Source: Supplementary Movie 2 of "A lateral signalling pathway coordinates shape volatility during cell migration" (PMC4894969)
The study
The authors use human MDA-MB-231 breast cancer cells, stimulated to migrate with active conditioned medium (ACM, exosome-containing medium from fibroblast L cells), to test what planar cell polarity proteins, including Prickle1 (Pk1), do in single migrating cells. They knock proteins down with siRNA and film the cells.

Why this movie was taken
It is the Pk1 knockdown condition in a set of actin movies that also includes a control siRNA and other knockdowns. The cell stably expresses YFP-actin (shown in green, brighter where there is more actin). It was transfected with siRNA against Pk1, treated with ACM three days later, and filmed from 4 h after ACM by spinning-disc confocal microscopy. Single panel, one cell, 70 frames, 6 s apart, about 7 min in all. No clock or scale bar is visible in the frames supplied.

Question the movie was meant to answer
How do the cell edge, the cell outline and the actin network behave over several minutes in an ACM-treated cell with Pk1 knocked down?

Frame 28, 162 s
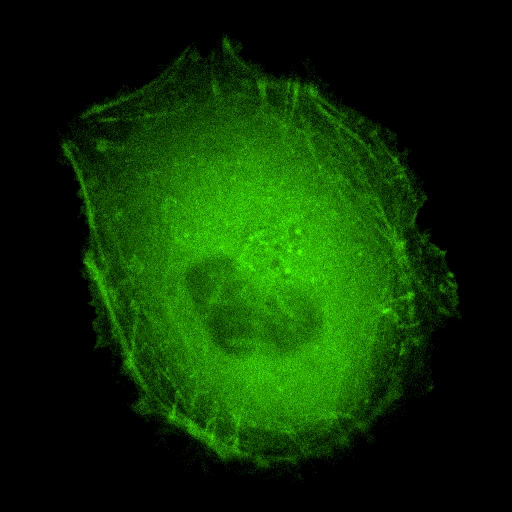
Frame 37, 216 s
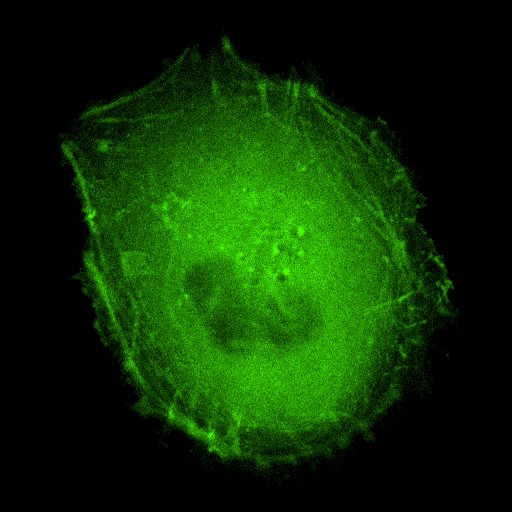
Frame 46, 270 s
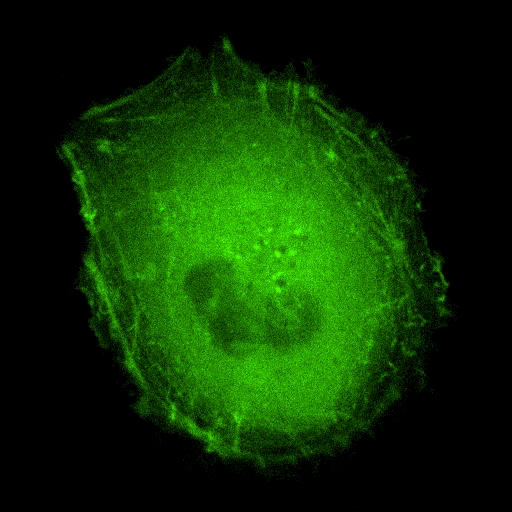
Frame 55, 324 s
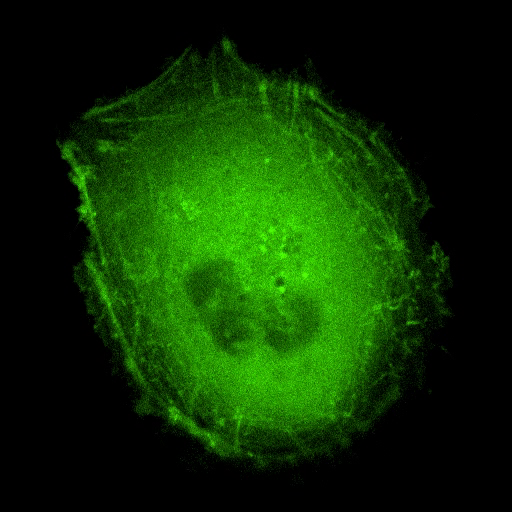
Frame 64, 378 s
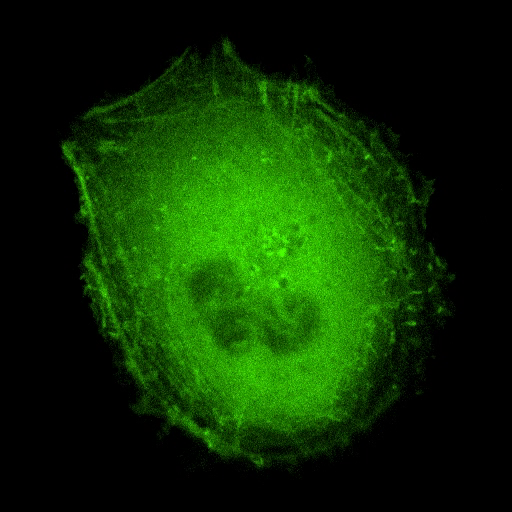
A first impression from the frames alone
Fold-forming activity seems to travel along a contractile cable toward its adhesion corner. Frames: the first clumps and loops appear near the lower part of this cable at about 198-216 s. Loops lie higher up by 270-294 s and wrap the cable up to the corner by about 306-330 s. They then thin out, while a small focus remains or returns near the original site by 378-414 s. The cable hardly moves. Established knowledge: actin assembly can spread laterally along cell edges as excitable waves, usually in lamellipodia. Inference: this may be a slow lateral wave using a stable bundle as its track, starting repeatedly from one site. The notes describe growth and decline here but not a direction. Independent patches switching on in sequence could look the same.

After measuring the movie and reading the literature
Edge folds switch on patchily, without clear travel
In one Prickle1-depleted breast cancer cell, small actin-rich folds appear at separate, mostly fixed spots along one side within a few minutes, and the data do not show that they travel along the actin cable to the corner.

The limits first. This is one cell, one cable and one main episode. The paper has no second Pk1-knockdown actin movie, and this movie carries no Rac, Arp2/3 or myosin reporter, so repeatability and cause cannot be tested. The test for direction came out borderline at most.

The first reader saw actin folds start low on the left flank, climb a cable and reach the pointed corner, and suggested a slow wave using the cable as a track.

The folds are real. The cable is bare at about frames 14-24, then gains a low clump, middle loops and a thickened corner, while it barely shifts. Drift, saturation and bleaching do not explain this. An earlier bout of thin veils fills frames 1-14.

The travel is not established. Four of five tracked bumps stay in place; the fifth moves 3 px. A corner veil is visible by frame 37, before the middle loops at frame 45, and at half-maximum corner and middle rise together. Net velocity is -0.07 px/frame with an interval including zero, though the same method recovers a planted wave.

Some measurements lean the other way. The faint veil's outline slopes toward the corner, one dim bump drifts 12-14 px before partly returning, and three of five short windows are corner-directed with intervals excluding zero. I therefore simulated fixed patches with random timing. They match the strongest window with p=0.16, three such windows with p=0.06, and the onset slope with p=0.135. The outline also widens downward. Short-range spreading both ways remains possible; a one-way track fits poorly.

Across the other actin movies, none of five cable segments in Smurf2 and Arhgap21/23 knockdown cells shows net travel over the movie. A few short windows do drift, and one Arhgap cable has five of ten tracks going one way. One control flank, the only usable one, is nearly still: its edge varies by about 1.0 px, against 1.9 px on this flank, and its velocity is -0.02 px/frame. Folds on marginal cables are thus seen in all three knockdown cells and are not special to Pk1 loss.

The source paper already reports ruffling all round the edge and irregular cycles after Pk1 loss. Its kymographs of this cell cross the opposite edge, and its fixed-cell figures show wider cortactin, more active myosin and stable adhesions. What remains is the timing of folds on one flank. Ordinary patchy ruffling at preferred sites is my inference.

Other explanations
1) Short-range spreading of a faint veil from one site, in both directions, over about 40 px (roughly 6 µm by my scale-bar estimate), with folds forming behind it: about 0.22. For: V-shaped veil contour and three corner-directed windows. Against: the low peak stays put, the corner precedes the middle, and the static-patch null gives p=0.06-0.16.
2) A one-way wave using the cable as a track to the corner: about 0.05. Against: velocity interval includes zero, 4 of 5 tracks static, onset order p=0.17, spread in both directions.
3) Drift, focus, bleaching or display artefact: about 0.03. Against: stable references, no saturation, stable frame mean. A small focus change altering the visible fold height cannot be excluded with a single plane.

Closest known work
Nearest: PMC4894969 (source, opened) - same cell; already reports ruffling all round the edge after Pk1 loss. Left over: only the timing and place of folds on this flank, in one event.
PMC3237434 (passages opened): paxillin-null cells form small lamellipodia along the whole periphery instead of mainly at corners; similar flank activity, different gene, no cable-guided travel in the passages read.
PMC7374753 (passages opened): actin ruffles spiral and advance along cells on fibres at 6.58 µm/min; true travel, different geometry.
PMC7380942 (passages opened): Rho/Rac propagating waves in MDA-MB-231; same cell line, whole-cell GTPase patterns, not edge folds.
PMC4484447 (passages opened): peripheral actin bundles with lamellipodia in prostate cancer cells; no travel along the bundle in the passages read.
PMC3080874 and PMC5481797 (search openings only): propagating waves of circular dorsal ruffles.

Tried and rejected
Fixed-threshold onset order (rho -0.31 to -0.69) is biased by patch growth; the static-patch null gives p=0.135 for -0.69. Half-max onsets are not ordered. Segment lags change sign: +3, -2, +2, +1, +1, +2 frames. Short-window velocities looked directed but were chosen after seeing the data, and the lowest of five has p=0.16 against matched patches. My first patch null used the whole 36-frame span, so I replaced it with a matched one. The first control line lay inside the cell; a contour was used instead and fits the top flank, but on the bottom it follows halo, so those values are discarded. Whole-frame registration gave 3 px of apparent drift, but static regions show it was not stage drift. Not possible here: a second Pk1-knockdown actin cell, or Rac, Arp2/3 or myosin reporters.

